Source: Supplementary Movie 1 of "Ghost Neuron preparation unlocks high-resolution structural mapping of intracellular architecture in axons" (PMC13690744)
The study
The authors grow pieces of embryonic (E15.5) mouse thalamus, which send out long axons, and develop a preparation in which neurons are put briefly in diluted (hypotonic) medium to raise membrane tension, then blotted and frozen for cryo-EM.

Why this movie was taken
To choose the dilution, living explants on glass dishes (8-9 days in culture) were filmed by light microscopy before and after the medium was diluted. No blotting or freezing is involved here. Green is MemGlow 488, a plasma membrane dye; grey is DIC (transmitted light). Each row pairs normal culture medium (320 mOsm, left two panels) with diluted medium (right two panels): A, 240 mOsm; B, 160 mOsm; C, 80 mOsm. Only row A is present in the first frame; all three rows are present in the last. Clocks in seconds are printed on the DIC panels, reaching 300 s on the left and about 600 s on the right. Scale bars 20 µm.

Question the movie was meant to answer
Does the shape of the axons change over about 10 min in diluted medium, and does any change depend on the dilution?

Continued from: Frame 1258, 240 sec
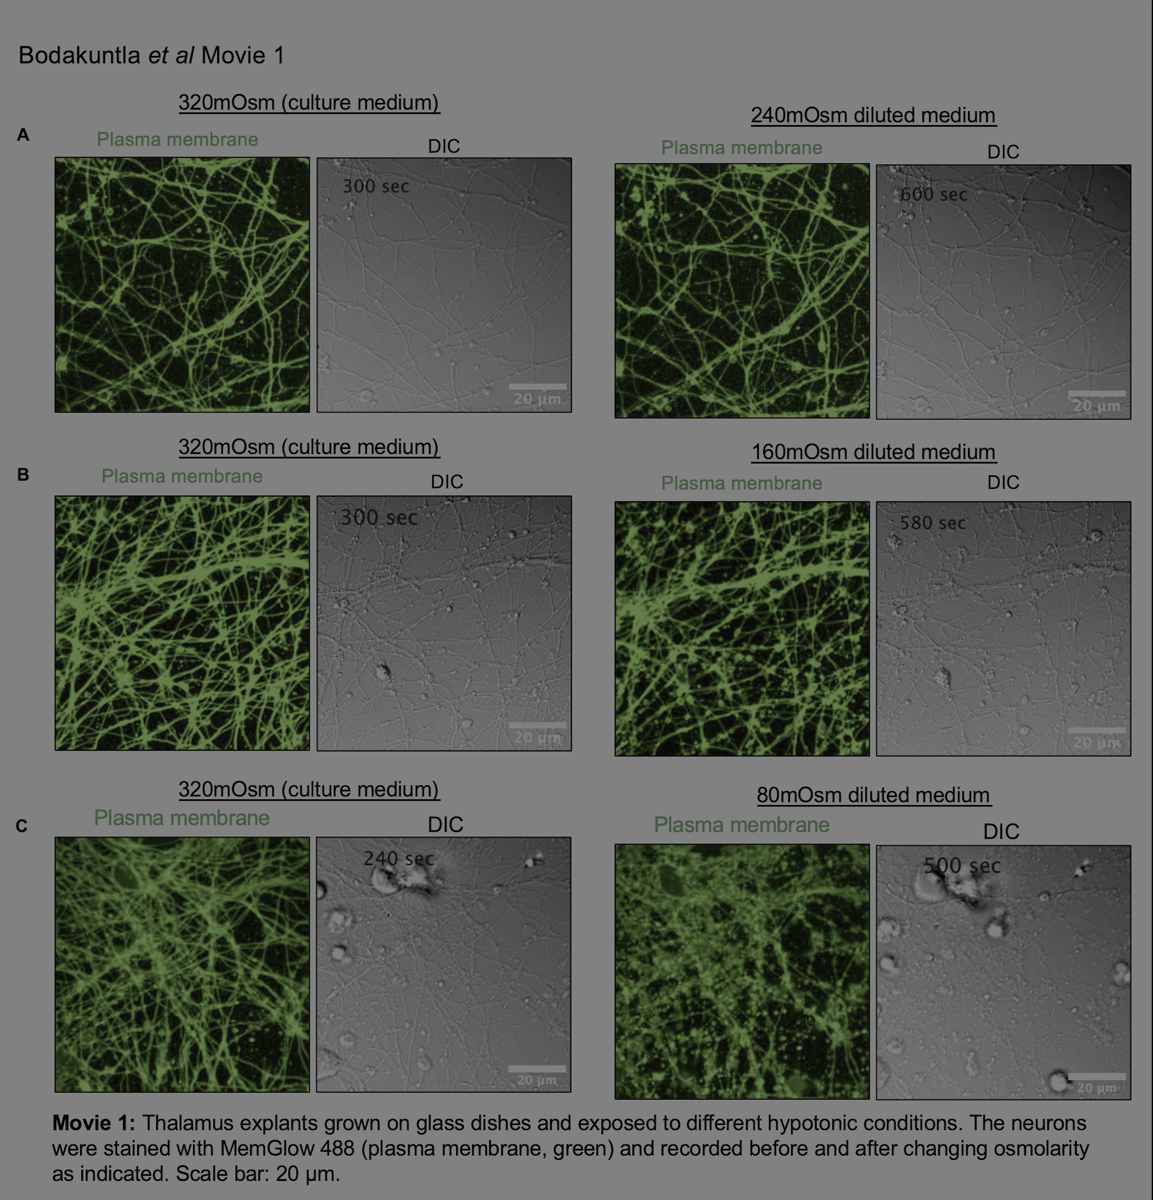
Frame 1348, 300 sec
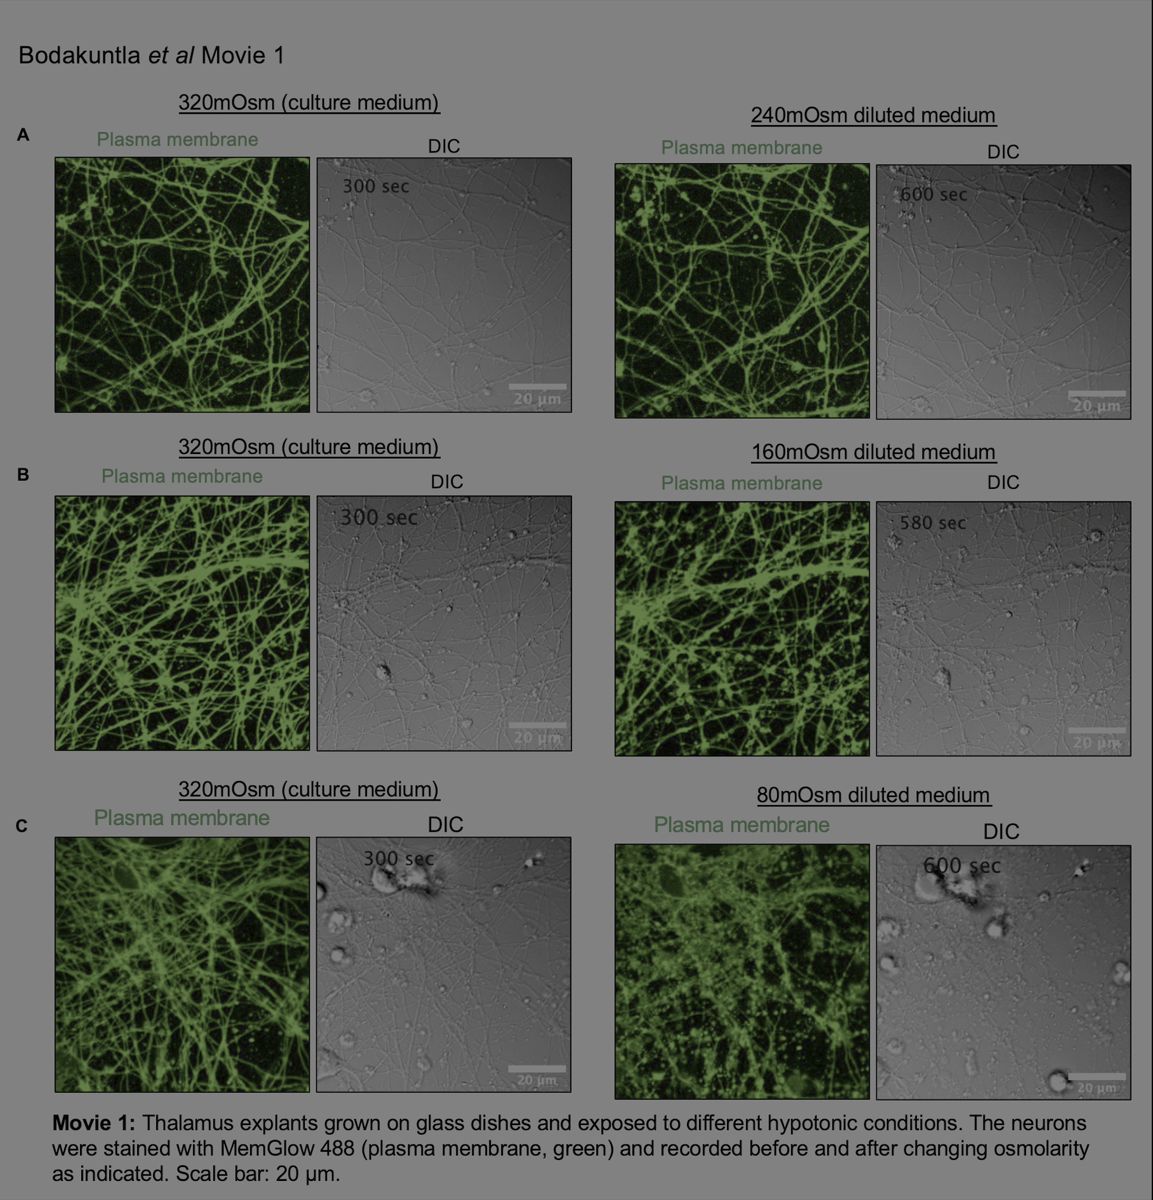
The thalamic axons in 80 mOsm medium end the ten minutes still heavily beaded, with no visible recovery or further breakdown from 500 to 600 s. MemGlow keeps the same rows of beads and DIC regains no continuous fine fibres, while axons in 320 mOsm medium stay fibrous to 300 s. The thicker bundles keep their courses, but several look granular, so axons within them are probably beaded too.

Across the three fields, axon shape therefore depends on dilution: mild beading that slowly and partly reverses at 240 mOsm, beading that persists almost unchanged at 160, and heavy beading that worsens for about four minutes at 80. This fits a limited reserve of membrane, cytoskeletal strength and solute loss that milder swelling does not exhaust. Beading was present by each first diluted frame, so even brief exposure could reshape axons at the stronger dilutions. One field per dilution, with no return to normal medium and no exchange into undiluted medium, leaves the exact threshold, reversibility, survival and the contribution of flow untested.

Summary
Each thalamic axon is a membrane tube held in shape by membrane tension, a spectrin-actin lattice and microtubules. Dilution should draw water in within seconds to a minute or so. When spare membrane and solute loss cannot keep pace, a taut tube can round up into beads joined by thin necks. In 320 mOsm medium the axons stayed mostly continuous for 300 s in all three fields. At 240 mOsm fine axons were mildly beaded at 0 s and DIC showed spindle swellings inside bundles; they smoothed slowly over about 300 s, then held to 600 s with small swellings still about three times as common as before. At 160 mOsm many were clearly beaded at 0 s and stayed so to 580 s, with at most slight relaxation. At 80 mOsm beading was heaviest at 0 s, and over the next four minutes or so thin threads between beads faded, raising the beaded share of the membrane signal by about a third before it levelled off to 600 s. Thicker bundles kept their courses throughout, although several at 80 mOsm became granular. MemGlow reports where membrane is, so tension, volume, solute loss and the state of the cytoskeleton were inferred, not seen.

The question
Yes: axon shape changes in diluted medium, and both the extent and persistence of beading increase with dilution. The movie answers this clearly in qualitative terms for these fields. Comparing 320 mOsm with the first diluted frame shows the beading, which is mild at 240, obvious at 160 and severe at 80 mOsm. After that the course differs: partial recovery, persistence and worsening. The answer is only partial for timing and threshold: beading began before each diluted clock, there is one field per dilution, density differs between fields, and focus may affect the finest threads. No control exchanges undiluted medium, so flow could contribute to beading. Survival and tension are not measured.

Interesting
Fine axons at 240 mOsm regain much of their smooth outline without return to normal medium. They may shed ions and water, add membrane, or recover from the flow of the exchange, which alone can bead hippocampal axons (PMC7886671). I am fairly sure of the slow, partial smoothing, unsure of the cause. A mock exchange, and a cytoplasmic volume dye with and without blockers of volume-regulated anion channels, would separate these.

Beads at 160 mOsm persist without obvious merging, while at 80 mOsm the threads between beads fade for minutes after water entry should be over. Cytoskeleton or adhesion may pin the beads as necks thin, or necks may break. I am fairly sure of both trends, less sure that focus plays no part. Photobleaching a cytoplasmic fluorescent protein in single beads would test continuity; labelled microtubules and spectrin would show what gives way.

The threshold may vary between cultures. In the paper's Supplementary Movie 2, sparser explant axons at 160 and 80 mOsm look far less beaded, even at 780 s. Density, exchange flow or axon health could explain this. I am moderately sure of the difference, because the dyes and display also differ. Repeating each dilution over many fields, at matched density and with controlled exchange, would show which response is typical.

